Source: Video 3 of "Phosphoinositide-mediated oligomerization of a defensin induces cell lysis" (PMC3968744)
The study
The authors examine how NaD1, a small cationic antimicrobial protein from flowers of the ornamental tobacco Nicotiana alata, interacts with membrane lipids and acts on fungal cells and cultured human tumour cells.

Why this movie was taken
To follow cell shape and the location of two dyes together over time in live cells given NaD1. The cells are U937, a human monocytic lymphoma line that is non-adherent and was immobilised on poly-lysine-coated coverslips. Red is propidium iodide (PI), a nucleic acid dye that does not cross intact membranes. Green is 4 kDa FITC-dextran (100 µg/ml) in the medium, which intact cells exclude, so they look dark against green. NaD1 (20 µM) and FITC-dextran were added at about 30 s (35 s in the main text). Live confocal microscopy, single merged view, 5 s per frame, about 10 min in all. Red detector gain was set high. No clock or scale bar is visible in the frames checked.

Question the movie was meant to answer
After NaD1 is added, does cell shape change, do the two dyes enter the cells, and if so when and where?

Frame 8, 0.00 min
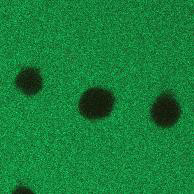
U937 monocytic lymphoma cells are meeting the dextran-bearing solution for the first time, and they are keeping it out. The medium carries no dextran signal until just before this frame, so FITC-dextran has only now arrived, and NaD1, which is stated to go in with it, has presumably arrived too. Three whole cells and part of a fourth stand out as dark, broadly rounded profiles. Their earlier shapes cannot be seen without dextran around them, so this movie holds no pre-treatment baseline. Broad roundness is normal for this non-adherent line, which the poly-lysine holds by charge rather than by active spreading.

The membrane is a lipid bilayer braced by cortical actin. In healthy mammalian cells generally, its anionic lipids, such as phosphatidylserine and PI(4,5)P2, sit mainly on the inner leaflet. Pumps and channels maintain ion gradients and volume, and a hydrophilic 4 kDa dextran cannot cross. Propidium iodide is also excluded, and it brightens strongly only on binding RNA or DNA. The cells show no PI signal above background.

NaD1 is cationic and could bind anionic membrane lipids. The experiment asks whether it deforms or breaches this barrier, with PI reporting access to nucleic acids and dextran testing for larger openings. NaD1 itself is unlabelled, but no cell yet shows blebbing or permeabilisation.

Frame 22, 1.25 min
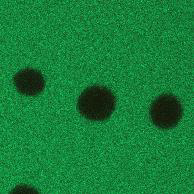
The U937 cells are rounding up while their membranes still hold as barriers. At first the right-hand cell tapered to a faint point and the left-hand cell developed a blunt corner; from about 0.6 min these projections drew in, leaving smoother, rounder outlines by 1.25 min. The cortical actin probably withdrew small ruffles or protrusions. The change follows the arrival of dextran, and presumably NaD1, within about a minute, so NaD1 could be disturbing membrane-cortex attachment, but ordinary shape dynamics or the disturbance of adding solution could do the same.

All three whole cells also widen together: their optical sections gain about 15 to 20% in area within the first half minute, then level off. Brief osmotic swelling after the addition would fit, but a focus shift toward the cell equators, common when fluid is added, would look alike, so this is weak evidence for NaD1-driven swelling.

No cell shows PI staining or dextran filling, and none is blebbing. If NaD1 is already binding these membranes, it has not yet opened a route that these dyes can detect.

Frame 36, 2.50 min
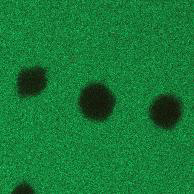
The U937 cells are still remodelling their surfaces behind intact barriers. The left-hand cell loses its round outline: a blunt corner pushes out on its upper right from about 1.7 to 1.9 min and persists, and by 2.5 min a second corner at the opposite end leaves it slightly elongated. The partly visible lower cell also narrows to a peak from about 1.9 min, while the central and right-hand cells stay round. Local actin-driven ruffling or uneven cortical tension probably shapes these corners, which are broad and low, unlike the balloon-like blebs expected where membrane detaches from cortex.

This weakens my suggestion that the rounding was an NaD1 effect, because at least one cell has since reversed it. The central cell has not kept widening either, which argues against sustained swelling.

No cell gains clear PI staining or fills with dextran. Two and a half minutes after the dextran, and presumably NaD1, arrived, any NaD1 bound to these membranes has not produced a leak detectable here.

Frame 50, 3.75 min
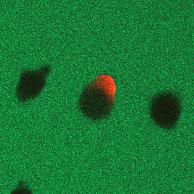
The central U937 cell's membrane is failing locally, at a bleb. A small protrusion rises from its upper right by 2.68 min, PI becomes detectable there between about 2.8 and 2.95 min, and the protrusion rounds out by 3.30 min. PI stays confined to the bleb, brightening slowly until about 3.57 min, then rises sharply by 3.75 min and spreads down the adjoining flank. This fits entry at or near the bleb, with PI binding cytoplasmic RNA there; most of the cell body, presumably including the nucleus, is not yet stained.

Dextran lags behind PI. From about 3.2 to 3.6 min the bleb holds only about a fifth of the medium's dextran signal, with no rise while its PI climbs. Dextran then increases in bleb and body from about 3.66 min, while the right-hand cell stays unchanged. The first opening therefore probably admits PI, which is smaller, better than 4 kDa dextran, and then widens, although RNA binding also makes PI the more sensitive indicator.

PI(4,5)P2 helps the ERM linkers join membrane to actin [PMC7073024], so NaD1 binding it could loosen the cortex and let internal pressure inflate a bleb. In U937 cells given another PI(4,5)P2-binding defensin, human beta-defensin 3, PI staining likewise began as blebbing began [PMC4811302]. This movie does not show NaD1 or lipids.

The left-hand cell draws its corner into a tapered process while excluding both dyes, so shape change alone does not mean leakage.

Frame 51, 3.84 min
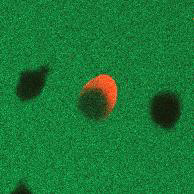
The central U937 cell's breach is now flooding its interior. Within about 5 s, PI sweeps from the bleb side down both flanks, forming a bright crescent around a rounded region that stays PI-poor. The neck between bleb and body has gone, so bleb and cell are merging into one ovoid, and part of the crescent is probably the enlarged bleb itself. The region's convex, fairly sharp edge suggests PI is moving through cytoplasm around an off-centre nucleus, though the region could simply include cytoplasm PI has not yet reached.

Dextran strengthens the case that the opening has widened: its signal in the PI-poor region rises from about a quarter to more than a third of the medium's level, while the right-hand cell stays dark, so a focus or gain change is unlikely. In the bleb PI came first, but deep in the body dextran now leads, probably because RNA captures PI on its way in, whereas dextran diffuses freely and, at 4 kDa, can pass nuclear pores. PI's entry from one side favours a local breach over uniform leakiness.

The left-hand cell's process thins slightly, but it and the right-hand cell still exclude both dyes, so failure is cell by cell.

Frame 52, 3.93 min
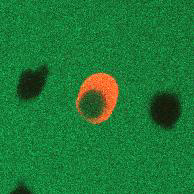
PI has now spread through almost all of the central U937 cell outside its core, and its two fronts have nearly met on the side opposite the bleb. The rim there is thinnest and faintest at the lower left, as expected if PI entered mainly at the bleb and was captured by RNA along the way. PI now wraps a compact, round, off-centre body that is probably the nucleus or its unstained core. The larger dark region in the last frame therefore also included cytoplasm that PI had not yet reached.

Dextran keeps rising inside this core, from under 40% to about 60% of the medium's level, so its route in is wide open. PI is small enough for nuclear pores, so its delay more likely reflects RNA binding outside than a sealed envelope.

The cell's outline grows mainly on the bleb side, so the bleb's base is broadening and much of the newly stained area is bleb rather than original cell body. Water drawn in by trapped macromolecules would fit: after electrical pore formation, U937 cells swell and form necrotic blebs this way [PMC3720895]. Bright PI at high gain also exaggerates the edge, so the true growth is smaller than it looks.

The left-hand cell's process is set off by a deeper notch, yet it and the right-hand cell still exclude both dyes.

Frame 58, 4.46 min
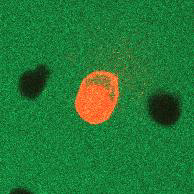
The central U937 cell is now spilling its contents as well as admitting dye. Within about 5 s of the last frame, a PI-stained plume bursts from the upper-right side where the bleb formed, is strongest by about 4.1 min, then spreads and fades. PI is dim when free, so the plume is probably RNA-rich cytoplasm escaping under internal pressure through a widened or burst breach. Its exit there strengthens the case for one local opening.

Meanwhile PI closes in on the nucleus from all around, filling it by about 4.3 min. The finally stained body exceeds the earlier dark disc, so that disc was probably only the unstained nuclear core. From about 4.2 min a cap above and beside the nucleus loses PI in patches and looks more like the dextran-filled medium. This cap lies mostly beyond the cell's pre-bleb outline, in the space the bleb opened, so it is probably the bleb's interior emptying through the breach while DNA and trapped RNA stay in the body. The enlarged outline holds and keeps a PI-rich rim, which could be RNA-bearing material left against membrane or cortex.

An emptied but persistent bleb matches the large, non-retracting blebs described for NaD1-treated tumour cells [PMC5253418].

The left-hand cell's process becomes a blunter lobe, yet it and the right-hand cell still exclude both dyes.

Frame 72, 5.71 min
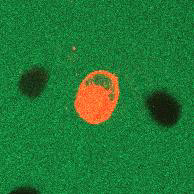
The left-hand U937 cell is probably starting to leak. It first draws its lobe back into the body, becoming a smooth oval by about 5.3 min while still excluding dextran. Between 5.54 and 5.71 min its interior brightens with dextran throughout, from about 15% to nearly 30% of the medium's level, while the right-hand cell stays dark. No bleb is visible, but a faint PI spot sits at the cell's upper edge from about 5.36 min, slightly before the dextran rise. It could mark a first entry site, as in the central cell, or a speck of PI-stained debris from its neighbour's plume, because similar specks drift in the medium. A shift out of focus could also raise the dextran signal.

The central cell has become a spent shell: its plume has largely dispersed by about 5 min, and the cap on the bleb side clears further toward the dextran level of the medium. Its outline holds steady, so the emptied bleb has neither retracted nor collapsed, while nucleic acids keep PI in the nucleus and probably in residual material along the rim.

The right-hand cell becomes more angular and elongated but excludes both dyes.

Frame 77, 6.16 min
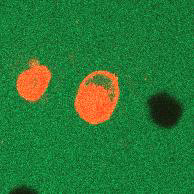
The left-hand U937 cell has lost its barrier, confirming that its earlier dextran rise was a leak and not a focus shift. PI appears at several points around its periphery by 5.80 min, closes into a ring by 5.89 min, then fills inward until the core is stained by 6.16 min. Dextran keeps brightening the core ahead of PI, repeating the order seen in the central cell's core and supporting RNA capture of PI in the cytoplasm before it reaches the nucleus.

PI does not sweep in from one side here. There may be several openings, or a breach may lie above or below this section. A PI-stained bud emerges at the cell's upper edge from about 5.9 min and stays attached, so it could be a bleb or extruding cytoplasm. It rises from one of the first patches to stain, next to the faint PI spot present there since about 5.36 min, so it may mark an early entry site, but the other patches appear in the same frame and the bud itself follows dye entry.

The right-hand cell becomes more compact but, like the lower cell, still excludes both dyes, so timing differs widely between neighbours.

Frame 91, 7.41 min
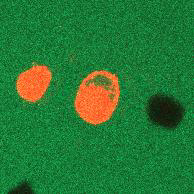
The U937 population has split into two permeabilised cells with nearly fixed outlines and two intact cells that still change shape. The right-hand cell broadens and becomes more angular, especially by 7.23 min, and the lower cell pushes its rounded edge into a peak from about 6.6 min. Both still exclude dextran and PI more than seven minutes after the dextran, and presumably NaD1, arrived. Their remodelling probably needs ATP-driven actin, which the leaky cells would be losing, so the corners look more like activity of living cells than a sign of imminent failure.

The left-hand cell finishes staining: PI covers its last pale core by about 6.25 min. Its bud shrinks to a faint stub, which suggests extruded, RNA-rich cytoplasm that dispersed, though a collapsing bleb is possible. No cleared zone opens as in the central cell, which fits the absence of a large bleb that could empty, though its nucleus may fill most of this section, or PI at high gain may hide some loss.

The central shell is essentially unchanged, so its remaining PI is stably held.

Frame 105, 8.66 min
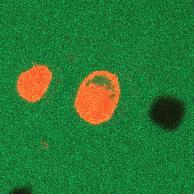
The two surviving U937 cells are drawing in their corners while their membranes still hold. The lower cell pulls its peak down gradually from about 7.5 min, passing through a lopsided slope to a low edge by about 8.5 min. The right-hand cell also loses its angles gradually and is nearly circular by 8.66 min, with little change in area, so this looks like reshaping rather than swelling. Probably their cortical actin is withdrawing ruffles and evening out tension.

The left-hand cell also smoothed shortly before it leaked, so rounding could precede failure. However, early rounding at 1.25 min was followed by new corners in the left-hand cell and by no prompt leak, so it predicts little alone. Both survivors exclude dextran and PI more than eight and a half minutes after the dextran, and presumably NaD1, arrived, and neither shows a bleb.

The two permeabilised cells barely change. Their PI persists and their outlines hold, consistent with retained nucleic acids in cells that no longer remodel actively.

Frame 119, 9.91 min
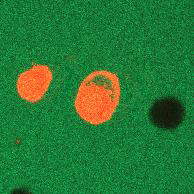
The U937 cells have settled into a split outcome, and little changes over this interval. The right-hand cell stays nearly circular and excludes both dyes almost ten minutes after the dextran, and presumably NaD1, arrived, as does the visible edge of the lower cell. The left-hand cell leaked soon after smoothing, but the right-hand cell has now stayed round for over a minute without leaking, which further weakens rounding as a sign of imminent failure.

The two leaky cells keep their outlines and PI, and the central cell's cleared cap on the bleb side persists, so nucleic acids remain trapped in stable remnants.

In the two cells that failed, the barrier held for minutes and dextran then filled the interior within about half a minute, although PI had entered the central cell's bleb more slowly beforehand. That pattern could reflect a threshold that the survivors have not reached, but they may equally be resistant. Local NaD1 accumulation, anionic lipid exposure or membrane-repair capacity could set the difference, but none is visible here. Only the central cell showed a bleb before dye entry, and this movie has no untreated cells for comparison.

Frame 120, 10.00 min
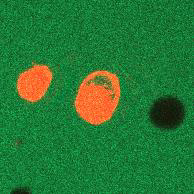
The U937 cells do not visibly change over this last 5 s. The right-hand and lower cells still exclude dextran and PI, while the two permeabilised cells keep their outlines and bound PI, so the split outcome holds to the end.

The movie therefore answers its question cell by cell. Counting from the arrival of dextran, and presumably NaD1, the central cell took up PI at a bleb after about 2.9 min and dextran after about 3.7 min. The left-hand cell leaked after about 5.5 min, with no bleb seen beforehand. In the central cell the bleb admitted PI before dextran, which fits an opening that began small and widened. In the core of both cells dextran then arrived ahead of PI, which fits large openings and RNA capturing PI on the way in. NaD1 disrupting inner-leaflet lipids such as PI(4,5)P2 remains a plausible cause, but neither is visible here.

Only two of four cells leaked, so the survivors may be delayed or resistant. Membrane disruption in just over half of cells has been reported for 10 µM NaD1 within 30 min on tumour cells [PMC5253418], so a mixed outcome is not surprising.

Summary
Each U937 cell depends on its plasma membrane, braced by cortical actin, to keep PI and dextran out. Dextran, and presumably NaD1, arrives at 0.00 min, and all four visible cells at first exclude both dyes while gently changing shape. The central cell raises a bleb by 2.68 min. PI is detectable there by about 2.9 min while dextran stays largely out until about 3.66 min; PI then spreads from this side around the nucleus, dextran fills the interior, the bleb broadens, and the nucleus stains by about 4.3 min. A PI-stained plume leaves near the bleb at 4.02 min, and the space on the bleb side then clears of PI while the enlarged outline persists.

The left-hand cell draws in a process, admits dextran between 5.54 and 5.71 min, and is stained by PI to its core by 6.16 min. The right-hand and lower cells exclude both dyes to 10 min while still reshaping. NaD1 is reported to bind PI(4,5)P2 in tumour cells and cause blebbing and lysis [PMC5386563], and PI(4,5)P2 helps link membrane to cortex [PMC7073024], but neither is visible here.

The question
The movie answers partly. Shape changes, and both dyes enter two of the four visible cells. The central cell blebs, then takes up PI at or near the bleb about 2.9 min after the addition and dextran about 0.8 min later; frames 3.75 to 4.46 min show one-sided entry, then whole-cell staining and a plume. The left-hand cell leaks about 5.5 min after addition with no bleb seen first; a faint PI spot at its upper edge from about 5.36 min, where a bud later emerges, is a possible entry site. The other cells stay sealed (10.00 min). Blebbing as the general route, and NaD1 as the cause, remain unproven: few cells, one optical section, no untreated control, and no view of the cells before dextran arrived.

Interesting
1. Dye order depends on place. In the central bleb PI builds up for about 0.8 min while dextran is mostly kept out, but in the core of both leaking cells dextran arrives before PI. The opening probably starts small and widens, after which RNA captures PI on its way in. I am confident of the order, less of the cause. Dextrans of several sizes, RNase treatment after fixing and permeabilising, and a non-binding small tracer would test it.

2. The central cell ejects PI-stained material within about 5 s, yet keeps its enlarged outline, a stained nucleus and a PI-rich rim around a cleared cap. The cap lies mostly where the bleb expanded, so it is probably an emptied bleb that did not retract, as reported for NaD1-treated tumour cells [PMC5253418]. The plume is clear; the rim's content is a guess. Membrane, RNA and actin labels, with osmotic protectants to lower the pressure, would test it.

3. Neighbours fail about 2.5 min apart or not at all, and the survivors keep reshaping. NaD1 loading, lipid exposure or membrane repair may differ between cells. The variation is certain for these four, its cause unknown. Labelled NaD1, a PI(4,5)P2 sensor and calcium chelation to block repair, across many cells, would separate these.

